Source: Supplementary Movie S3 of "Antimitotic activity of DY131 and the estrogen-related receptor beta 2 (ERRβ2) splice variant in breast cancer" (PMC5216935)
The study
The authors ask what DY131, a synthetic ligand of the orphan nuclear receptors ERRβ and ERRγ, does to the growth and cell cycle of human breast cancer cells, and what the splice variants of ERRβ do.

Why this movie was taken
As the probable vehicle control for live imaging of mitosis. MCF7 cells stably expressing histone H2B-GFP (green, marks chromatin) were held overnight (18-22 h) in 100 nM nocodazole, a microtubule inhibitor, then washed and released into medium with DMSO. Spinning disk confocal, 20x objective, 10-plane z-stacks at 1 µm spacing. One field at left with a small clock and a scale bar (value not legible); an enlarged clock at right. White arrows mark cells of interest. The clock runs from 0 to 6 h 21 min 48 s over 57 frames, about 7 min apart on average.

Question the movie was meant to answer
What do the chromatin and nuclei of the cells do after release, and how long does each change take?

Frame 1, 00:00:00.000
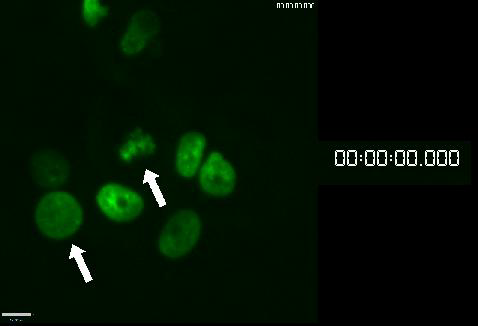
These breast cancer cells carry GFP on histone H2B, so the signal reports where chromatin is and how tightly it is packed; spindle, membrane and cytoplasm are unseen. Normally, chromosomes condense, the nuclear envelope breaks down, and microtubules capture the kinetochores and align the chromosomes. Unattached kinetochores keep the spindle checkpoint on, which restrains APC/C-Cdc20 and so protects securin and cyclin B. Nocodazole removes the microtubules and holds cells there. In other cells, washout lets microtubules regrow within minutes, so the movie tests whether these cells then build a spindle, align, separate their chromosomes and reform nuclei, and how fast, probably with DMSO alone.

At the start, the central arrowed cell is in mitosis: its chromatin is condensed into an irregular, knobbly cluster with no nuclear outline and no tight metaphase plate, as expected if the chromosomes are still unaligned after the block. The other arrowed cell is in interphase, with a large, round, smooth and evenly labelled nucleus; it may be in G2, but H2B alone cannot show that. Most neighbours are also in interphase, with smooth-edged nuclei, some with dark holes that are probably nucleoli. They may not have reached mitosis during the block, or may have slipped out of it; the one nucleus with a small bulge fits slippage only weakly.

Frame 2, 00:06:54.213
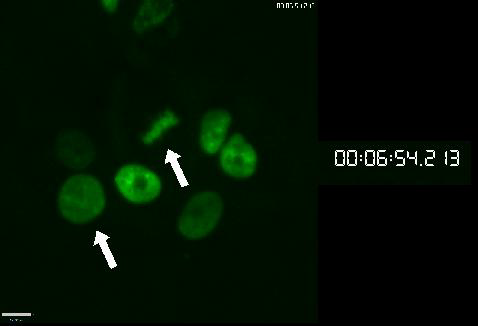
The central arrowed cell has brought its chromosomes into line: in under seven minutes its broad, knobbly chromatin cluster has become a narrow, straight bar, the look of a metaphase plate seen edge-on. This implies that microtubules have regrown into a working bipolar spindle. Kinetochore motors and microtubule growth and shrinkage are probably moving sister kinetochores to the midzone, where pulling from opposite poles holds them. Such quick alignment suggests that spindle assembly was already under way at clock zero, since washout and mounting take time. A tilted plate turning edge-on could explain part of the change. The plate is still single, so cohesin presumably still holds the sisters together; H2B cannot show whether the checkpoint has been satisfied.

A cell at the field edge has changed as well: its oval nucleus is now strongly mottled, as expected if its chromosomes are condensing in prophase. A small faint chromatin body lies beside it, as it already did at clock zero. The other arrowed cell keeps a round, sharply bounded nucleus; its faint streaks are too weak to call the start of condensation. The remaining interphase nuclei keep their form, their shared displacement being drift of the field.

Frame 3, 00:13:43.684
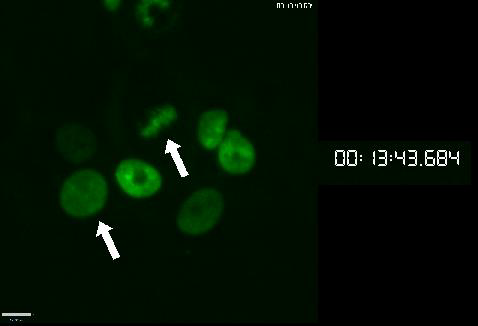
A cell at the field edge has probably just entered mitosis: its mottled, oval nucleus has given way to separate bright clumps around a dark centre, with no smooth nuclear border. In other cells, cyclin B-CDK1 drives condensin to compact the chromosomes and phosphorylates lamins so the envelope comes apart. Chromosomes then often form a ring around the young spindle, which would fit this pattern. Because the cell is cut off by the field edge, dying, fragmenting chromatin cannot be excluded.

The central arrowed cell stays in metaphase, its chromatin still a single bar but slightly broader and fuzzier-edged. Chromosome oscillation, or slight tilt or defocus, could explain this; no gap shows that sisters have separated, so anaphase has not visibly begun about seven minutes after alignment. The other arrowed cell remains in interphase, its nucleus smooth and round.

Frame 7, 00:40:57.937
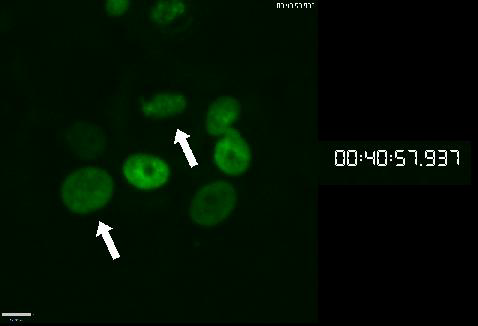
The central arrowed cell is still holding in metaphase, about 34 minutes after its chromosomes first lined up. Its chromatin remains one mass with no gap, so APC/C has probably not yet triggered sister separation. The plate has turned by a few tens of degrees, mostly by clock 27 minutes, while neighbouring nuclei did not turn with it, so the spindle itself probably rotated. In other cells, cortical dynein pulling on astral microtubules does this. The plate has also become broader and dimmer, through tilt or looser alignment, and a small tuft now projects from one end. If that is a poorly attached chromosome, it could keep the checkpoint on, but H2B cannot show attachment.

The mitotic-looking cell at the field edge now shows a patchy, compact cluster instead of a ring, and has formed no visible bar. Its chromosomes may be unaligned or viewed face-on, and it shows no progressive fragmentation, which weakens the case for death. The other arrowed cell stays in interphase, its nucleus slightly more oval but smooth-edged.

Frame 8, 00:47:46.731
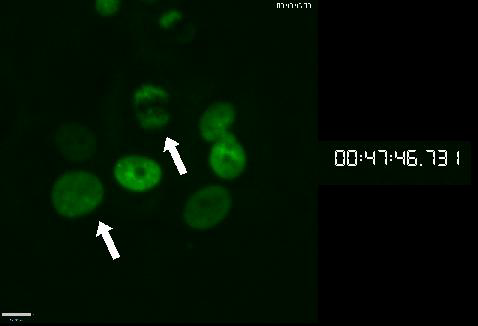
The central arrowed cell has entered anaphase: its single plate has split into two sets of chromatin on either side of a dark gap, moving apart across the old plate. Sister separation therefore began 34 to 41 minutes after alignment was first seen. The checkpoint has presumably been satisfied, letting APC/C-Cdc20 destroy securin and free separase to cut cohesin. Shortening kinetochore fibres and spindle elongation then probably pull the sets apart. Each set bows, its edges trailing toward the midzone, and faint chromatin remains in the gap, mostly on one side. This could be trailing arms or lagging chromosomes from merotelic attachments.

The mitotic cell at the field edge has probably entered anaphase in the same interval. Its patchy cluster has become one short, bright bar carrying about half the earlier H2B signal, and the edge of a second piece of chromatin shows at the field margin, facing the bar, where a sister set would lie. That is about 27 to 41 minutes after its chromosomes became condensed, and it argues against death. The dim patch on the bar's other side is not the sister: it is the small faint body that lay beside the nucleus before mitosis. The other arrowed cell stays in interphase.

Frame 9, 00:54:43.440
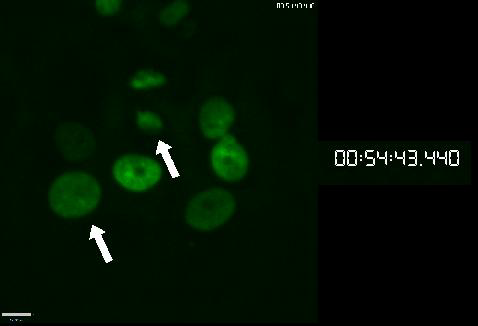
The central arrowed cell has carried its sister chromatids far apart and is now in late anaphase or early telophase. The distance between the two sets has grown by about two-thirds in seven minutes, and each has drawn together into a compact mass. Spindle elongation, with antiparallel microtubules sliding in the midzone, probably drives much of this, while falling CDK1 activity would prepare each set for a new nuclear envelope. Neither set has yet swollen into a rounded nucleus, and cytokinesis cannot be seen with H2B. No chromatin remains visible in the gap, so the earlier faint material was more likely trailing arms, or laggards that caught up, than a lasting bridge. The set nearer the arrow looks smaller and dimmer; tilt or defocus could explain this, so it does not prove unequal segregation.

In the cell at the field edge, the bright bar has become a larger, dimmer, smoother oval with the same total H2B signal, as expected if one sister set is decondensing after anaphase. The small faint body is still beside it. The other arrowed cell stays in interphase.

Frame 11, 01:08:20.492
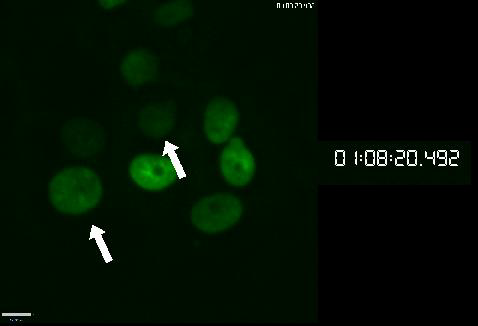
The central arrowed cell has left mitosis and is rebuilding two daughter nuclei. By clock 1 h 01 min, about 14 to 20 minutes after sister separation, both compact chromatin masses had become smooth ovals, and they are now larger, rounder and, in the daughter nearer the arrow, dimmer still. With CDK1 inactive, phosphatases probably let condensin release and the nuclear envelope reassemble, so that nuclear import swells each nucleus and spreads the H2B thinner. A shift out of focus as the daughters flatten may add to the dimming.

The daughters have also moved further apart, which fits late spindle elongation or respreading after cytokinesis. Their similar diameters weaken the earlier hint of unequal segregation. The daughter nearer the arrow remains dimmer with a faint corner, too weak to call a lobe, and no separate micronucleus is visible.

The cell at the field edge is rebuilding a nucleus on the same schedule: its chromatin is now a smooth, faint oval. The other arrowed cell remains in interphase.

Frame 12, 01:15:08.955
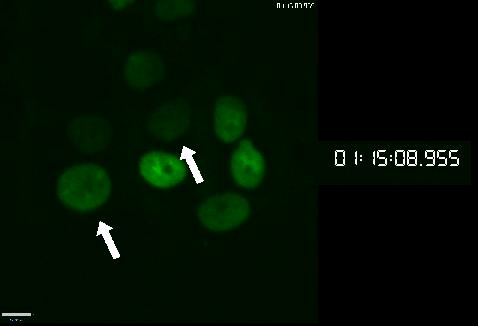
The two daughter nuclei are still expanding in early G1. The daughter nearer the arrow has grown from a compact round nucleus into a larger, slanted oval and has dimmed again, while its sister has enlarged slightly. The bright interphase neighbour has not faded to match, so bleaching is unlikely to be the main cause. Import through new nuclear pores and continued chromatin loosening probably dilute the H2B, with flattening and focus contributing. The faint corner noted earlier has merged into the oval outline, which favours nuclear reshaping over a lasting lobe.

The distance between the daughters has barely changed after allowing for the shared drift of the field, so their rapid separation is over. Neither shows clear nucleolar holes yet; these may be forming but lost in the weak signal.

The other arrowed cell remains in interphase, without condensing chromatin. The bulged neighbouring nucleus keeps its bulge, a stable shape rather than a step toward division.

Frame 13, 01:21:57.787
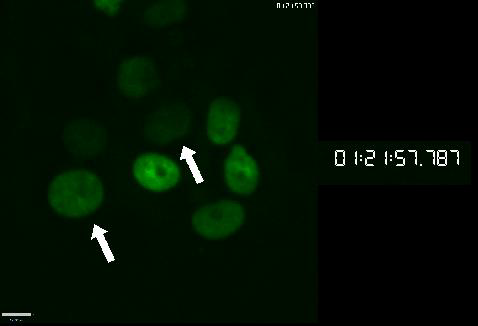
The daughter nucleus nearer the central arrow is still expanding as it moves through early G1. It has become roughly a tenth larger and slightly fainter, while the bright interphase neighbour keeps its signal, so continued nuclear import and chromatin loosening remain the likely causes, with flattening or defocus contributing. Growth now looks gradual compared with the rapid swelling at mitotic exit. The daughter still shows no clear nucleolar hole, although its weak signal could hide one.

The edge cell that divided keeps a smooth, faint, oval nucleus that is also still dimming, with no condensed clumps, so it too is in interphase. Drift is bringing a different, brighter nucleus beside it further into view. That nucleus has been at the field edge since clock zero; its outline is bright, lumpy and angular, but too much is cut off to stage it.

The other arrowed cell remains in interphase, its nucleus round, smooth-edged and almost unchanged in size. The bulged nucleus also keeps its shape.

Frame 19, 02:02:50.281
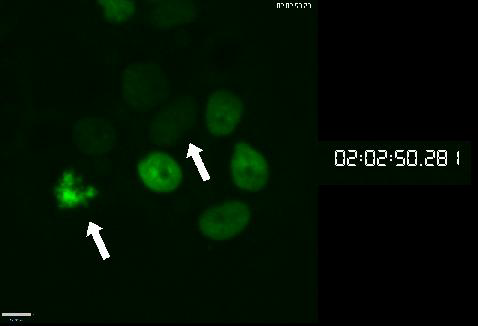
The second arrowed cell has entered mitosis. Its nucleus, smooth until about clock 1 h 42 min and at most faintly grainy at 1 h 49 min, was clearly mottled, rounder and slightly smaller by 1 h 56 min, as in prophase. Within the next seven minutes its chromatin collapsed into a bright, ragged cluster with projecting clumps and no nuclear border. Rising cyclin B-CDK1 has probably driven condensin compaction and lamina disassembly, giving microtubules access to the chromosomes. The cell is now in prometaphase, with no plate yet. It was therefore probably in G2 at clock zero and, unlike the first cell, has begun mitosis after washout, as the edge cell also did.

The first cell's daughters stay in interphase; the one farther from the arrow has widened and faded, becoming more like its sister.

The edge cell's reformed nucleus remains smooth and faint. The brighter, angular nucleus next to it holds its signal and shows no separate clumps like those of this prometaphase cluster, so it is probably an interphase nucleus of irregular shape.

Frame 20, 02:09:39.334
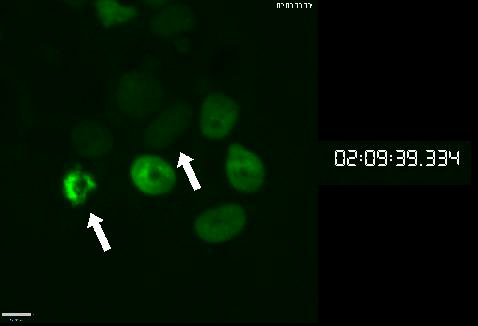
The second arrowed cell is organising its chromosomes around a forming spindle. Within seven minutes, its ragged cluster has drawn in the projecting clumps and become a compact, uneven ring of bright chromatin around a dark centre. In other cells, early prometaphase chromosomes often gather in such a rosette, with kinetochores attached to the sides of microtubules and dynein pulling them toward the poles, a step that helps bring chromosomes into the young spindle [PMC5832872]. The ring suggests that microtubules are working again about two hours into the movie. A metaphase plate viewed down the spindle axis could look similar, as could chromosomes around a monopolar spindle, so H2B does not yet show bipolar attachment. No sister separation is visible.

The first cell's daughters remain in interphase, as does the edge cell's smooth, faint nucleus, which still has the small faint body beside it. The brighter neighbouring nucleus, now further in view, has an angular outline with a pointed lobe but no separate chromosome clumps, which supports a misshapen interphase nucleus.

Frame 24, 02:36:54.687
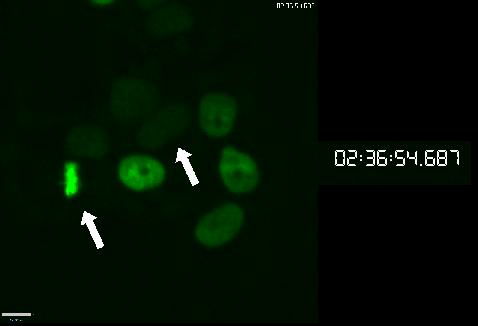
The second arrowed cell has finished congression: its chromosomes now form a narrow, straight metaphase plate seen edge-on, so it has built a working bipolar spindle. Its ring opened into a loose, irregular cluster by clock 2 h 16 min, and most chromosomes were in a bar by 2 h 23 min. Several clumps lagged on one side, thinned out by 2 h 30 min, and have now joined the plate or left the focal planes. In other cells, chromosomes stranded near a pole need the kinetochore motor CENP-E to start promptly toward the midzone [PMC12540835], and unattached kinetochores delay anaphase. The tight plate thus appeared about 34 to 41 minutes after the nuclear border was lost. This sequence argues against the earlier alternatives of a face-on plate or a lasting monopolar spindle. No gap shows sister separation.

The first cell's daughters remain in interphase, faint and smooth. Drift has brought a second smooth, faint nucleus into view against the edge cell's reformed one, matching it in signal. No nucleus lay in that position before the edge cell's mitosis, so it is probably the sister daughter, which supports a completed division. The bright, misshapen neighbour has nearly drifted out of view.

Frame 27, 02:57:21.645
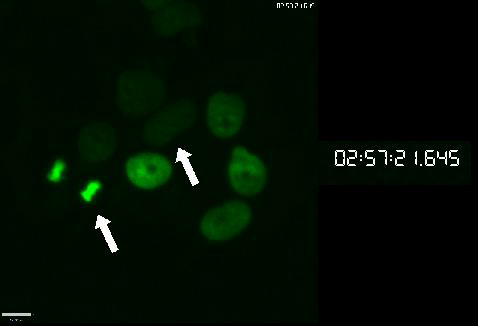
The second arrowed cell has passed through anaphase onset: its single metaphase plate has become two compact, well-separated chromatin sets. The plate was still single at clock 2 h 50 min, though thicker, which could mean tilt or separation just starting. Sisters thus parted roughly 14 to 20 minutes after the tight plate was first seen, and about 48 to 61 minutes after the smooth nucleus was lost. Counted instead from the first bar with stragglers, at 2 h 23 min, the interval is 27 to 34 minutes. The plate stage was therefore shorter than the first cell's 34 to 41 minutes, but by how much depends on when the plate is called formed, and two cells cannot establish a cause.

Within seven minutes the sets moved about one plate length apart, so kinetochore-fibre shortening and spindle elongation have probably both contributed. No chromatin is visible between them, giving no sign of a bridge or laggard. The plate tilted before splitting while neighbouring nuclei kept their orientation, so this spindle probably rotated too.

The first cell's daughters remain in interphase with faint, smooth nuclei.

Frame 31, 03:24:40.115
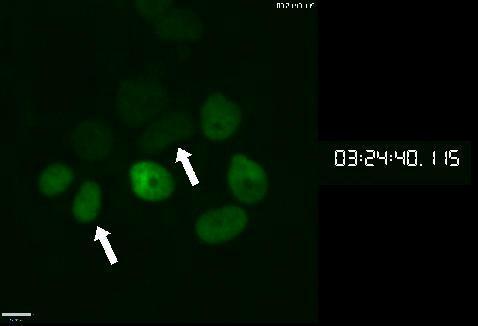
The second arrowed cell has left mitosis and is rebuilding two daughter nuclei. The fastest change came first: by clock 3 h 04 min both compact chromatin sets had swollen and dimmed sharply, and by 3 h 11 min they were smooth ovals, about 14 to 20 minutes after sister separation. Expansion has since slowed. The first cell took a similar time, so the two cells exited at much the same pace even though their plate stages differed. Loss of CDK1 activity, envelope reassembly and nuclear import probably drive this swelling again; the bright neighbour shows no comparable fading.

The daughters are similar in size and brightness, with no separate micronucleus, which fits even segregation. Their centres have stayed about the same distance apart, so chromatid separation was essentially complete at the start of this interval. Both nuclei have turned, perhaps as the cells respread, but H2B cannot show whether cytokinesis has divided them.

The first cell's daughters remain in interphase.

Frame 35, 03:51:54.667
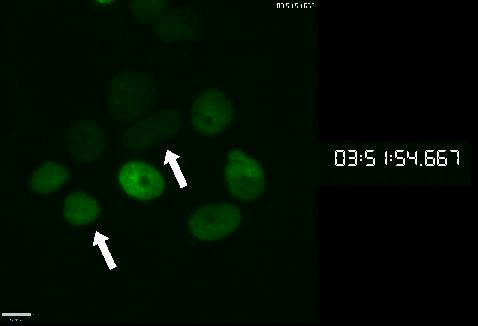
The second cell's daughter nuclei are now reshaping in early G1 more than they are growing. The daughter nearer the arrow changes most: it kept its tall, narrow oval until clock 3 h 31 min, was broad and rounded by 3 h 38 min, and has since widened into a squat, slightly angular shape. Its sister has lengthened and flattened more gradually. Both have gained less than a tenth in area and dimmed by about a tenth, so expansion continues but is far slower than just after mitotic exit, as nuclear import and chromatin loosening wind down. The shape changes look like turning or remodelling by the cytoskeleton as the cells respread. The nuclei are also slightly further apart after allowing for drift, consistent with daughters moving apart after cytokinesis, though H2B cannot confirm that division. Neither shows a clear nucleolar hole or micronucleus.

The first cell's daughters stay faint, smooth and in interphase, as do the edge cell's paired nuclei, and no fully visible neighbour has begun condensing chromatin. The sliver of bright chromatin at the field edge is probably the misshapen neighbour drifting back, too cut off to stage.

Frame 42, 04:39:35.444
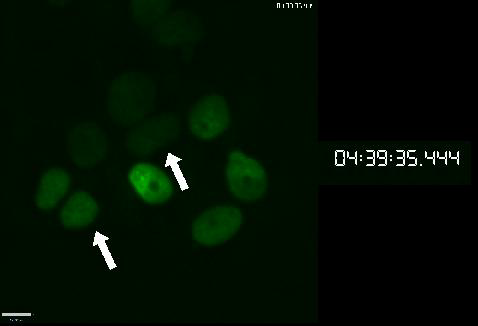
The second cell's daughters are settling into early G1, about 100 minutes after anaphase, as their nuclei move closer and slowly enlarge. The daughter farther from the arrow has turned from a slanted oval to a nearly upright, slightly bean-shaped one, mostly by clock 4 h 19 min, while its sister has become rounder. Their areas have grown by about 13 to 19 percent and the nearer daughter has dimmed slightly, so slow nuclear import and chromatin loosening probably continue, with flattening contributing. The gap between them has narrowed, so the slight separation seen earlier was not sustained. Actomyosin and microtubule forces on the nuclei, or movement of the respreading cells, could explain this.

The brightest interphase neighbour has shifted away from these daughters and flattened along one side, mainly after clock 4 h 26 min. Its persistent nucleolar hole and continuous chromatin argue against prophase. The first cell's daughters remain in interphase, and no visible cell has entered mitosis.

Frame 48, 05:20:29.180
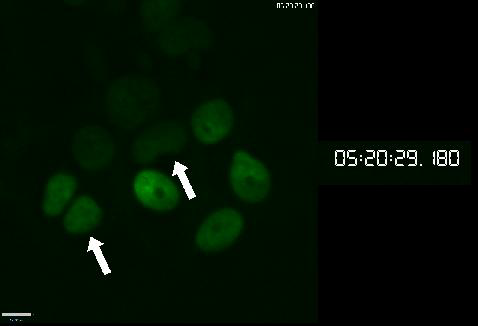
The field stays in interphase: no visible cell condenses its chromatin, and both arrowed cells' daughters keep smooth nuclei. This is now about 140 minutes after anaphase in the second cell and more than four and a half hours after it in the first, so both appear to be in G1, though H2B cannot mark when S phase begins.

The second cell's daughter nuclei have moved slightly closer again, with little change in size or signal, so expansion has nearly levelled off. Their closeness suggests that the daughters remain neighbours.

The brightest interphase nucleus regained a full oval outline by about clock 5 h, so its earlier flattening was a temporary deformation, probably from cytoskeletal or neighbour pressure. The first cell's daughter beside it now has a shallow dent on the facing side, which may reflect similar forces. The bulged nucleus keeps its knob without clear change, as expected of a stable irregularity of the nuclear envelope.

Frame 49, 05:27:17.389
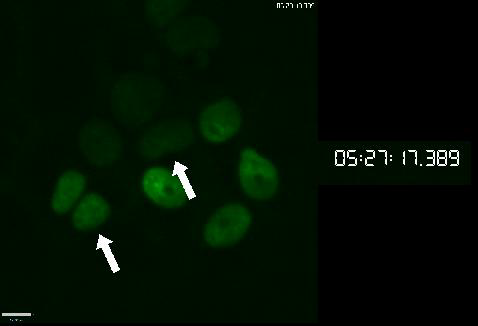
The system did not visibly change state over these seven minutes: no visible cell condenses its chromatin, and both arrowed cells' daughters keep smooth, continuous nuclei. The second cell's daughters hold nearly the same spacing, size and H2B signal once the shared drift of the field is allowed for, so their post-mitotic expansion still looks close to a plateau, as expected for cells established in G1, about two and a half hours after anaphase.

The dent in the first cell's daughter, beside the brightest nucleus, now looks shallower. It may have been a passing deformation, but this nucleus is too faint to be sure. The bulged nucleus keeps its knob. In the round interphase neighbour nearby, the chromatin bordering the nucleolar hole stands out as a brighter streak. This could be perinucleolar chromatin coming into focus, and it is too local to suggest prophase.

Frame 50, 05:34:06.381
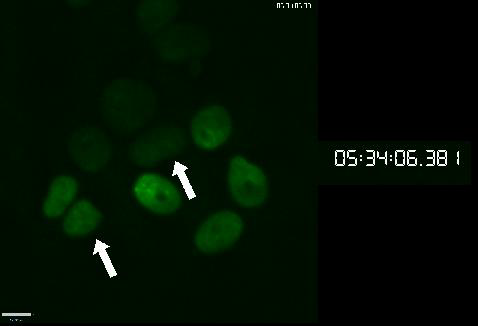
The cells remain in interphase, and none changed state over these seven minutes: every visible nucleus keeps a continuous border, and no chromatin condenses. The second cell's daughters, now about two hours 40 minutes past anaphase, stay close together with much the same size and H2B signal, as expected in G1. The daughter nearer the arrow has a slight corner on its outer side, probably a small deformation or turn rather than a new lobe.

In the round neighbour, the bright streak now curves around the nucleolar hole, which strengthens its reading as perinucleolar chromatin, probably compact heterochromatin of the kind that commonly lines nucleoli. The brightest nucleus keeps its nucleolar hole, and the hole in the lowest nucleus is slightly shallower but still there. Such small differences suit focus shifts or nuclear turning, with no sign of nucleolar disassembly. The bulged nucleus keeps its knob, apart from small differences in view.

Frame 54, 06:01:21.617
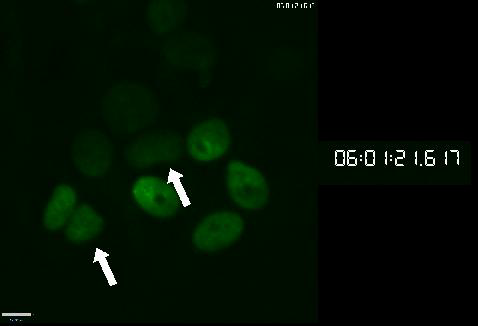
The cells stay in interphase, and this interval shows nuclei moving within the cell cluster rather than any step in division. About three hours after anaphase, the second cell's daughter nuclei are nearly touching. The one farther from the arrow has moved alongside its sister, mostly after clock 5 h 47 min, while the centre-to-centre distance has barely changed. Each keeps its own outline, so these are two neighbouring nuclei, not one rejoining. The nearer daughter keeps its slightly angular outer side.

The round neighbour's nucleus has shifted steadily toward the bulged nucleus, by about a quarter of its own diameter and well beyond the small movements of most others. Crawling of its cell or cytoskeletal pulling on the nucleus could do this; without a membrane marker I cannot separate them. Its nucleolar hole and bright rim are now sharper, and the dark patches in the lowest nucleus persist, so its nucleoli remain. The first cell's daughters remain faint and smooth.

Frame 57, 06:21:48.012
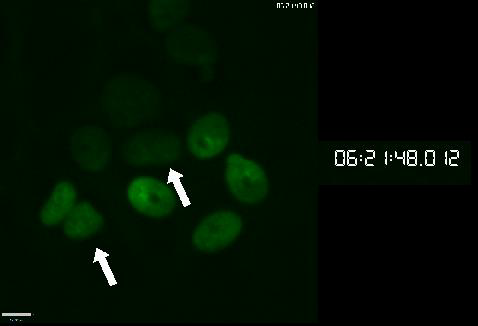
The cells end the movie in interphase: every visible nucleus keeps a continuous border and none condenses its chromatin. The second cell's daughters, about three and a half hours after anaphase, still lie side by side with separate outlines, the farther one tilting slightly. The first cell's daughters remain faint and smooth about five and a half hours after theirs. None shows a separate micronucleus, so both divisions left stable nuclei, probably in G1, although small losses of chromosomes would escape H2B imaging. The edge cell's two smooth, faint nuclei also lie side by side, in line with a completed third division.

The remaining changes are small movements of interphase nuclei. The round neighbour has nearly stopped approaching the bulged nucleus and keeps its new position beside it. The brightest nucleus looks slightly rounder, and its bright foci now lie beside the nucleolar hole, probably through turning or a focus change. The bulged nucleus still has its knob, a lasting feature of its envelope.

Across the movie, the arrowed cells aligned their chromosomes, separated them and rebuilt nuclei, showing that microtubule function had recovered sufficiently after washout.

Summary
Nocodazole removes the microtubules that chromosomes need to align, so the spindle checkpoint normally holds cells in mitosis; washout lets a spindle form. H2B-GFP shows only the chromatin.

The first arrowed cell began with condensed, unaligned chromosomes. It formed a plate by 7 min, separated its sisters between 41 and 48 min, and rebuilt smooth nuclei by 1 h 1 min. The second kept a smooth-edged nucleus, was mottled as in prophase by 1 h 56 min and was in prometaphase by 2 h 3 min. Its chromosomes formed a ring (2 h 10 min), a bar with stragglers (2 h 23 min), then a tight plate (2 h 37 min). Sisters had separated by 2 h 57 min, and nuclei were smooth by 3 h 11 min. An unmarked cell at the field edge also divided, with high probability: mottled at 7 min, condensed by 14 min, it split between 41 and 48 min and had a smooth nucleus by 1 h 1 min. APC/C activation probably triggered each separation, with CDK1 loss allowing decondensation. All daughters then stayed in interphase, probably G1, until 6 h 22 min. Most neighbours never visibly divided.

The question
The movie answers clearly for two cells, fairly well for a third, and only partly for the population. Alignment took under 7 min of imaging in the first cell, already arrested at clock zero; in the second the tight plate appeared 34–41 min after the nuclear border was lost. From first plate to separation took 34–41 min in the first cell; in the second it was 14–20 min from the tight plate or 27–34 min from the first bar. From loss of the nuclear border to separation took 48–61 min in the second cell and 27–41 min in the edge cell. Smooth nuclei followed within about 7–20 min. Clocks 0, 6:54, 40:58, 47:47 and 1:01 bracket the first cell; 1:56, 2:03, 2:37, 2:50, 2:57 and 3:11 the second. Sampling limits precision to about 7 min. The washout-to-imaging delay, cytokinesis and any DY131 effect cannot be judged from this movie.

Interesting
The first cell's daughter nuclei are larger and fainter than the second's at similar ages (82 min after anaphase at 2:10, about 100 min at 4:40): about one and a half times the area. The first cell already carried only about half to three-fifths of the second's total H2B-GFP signal before it divided, so weaker reporter expression probably explains much of the faintness. The larger area could mean flatter nuclei or more DNA after arrest; DNA dye quantification and full z-volumes would test it.

The edge cell's H2B signal halved when its cluster became a bar, and a second nucleus of matching brightness later came into view where none lay before its mitosis. A small faint body lay beside this cell's nucleus before division, stayed off the chromosomes during it and remained beside one daughter nucleus afterwards (0, 0:41, 2:10). It may be a micronucleus that persisted through mitosis, as most do in HeLa cells [PMC7502055]. It is dim, so confidence is moderate; lamin and centromere labels would identify it.

The first cell may have held its plate longer than the second. Arrest may have left attachment errors that delayed checkpoint silencing, but the difference depends on when a plate is called formed. Time many cells grouped by state at washout, with Mad2 or cyclin B reporters and an Mps1 inhibitor.

One interphase nucleus keeps a knob throughout, which could reflect slippage from the block or earlier missegregation. Imaging through the block would separate these.

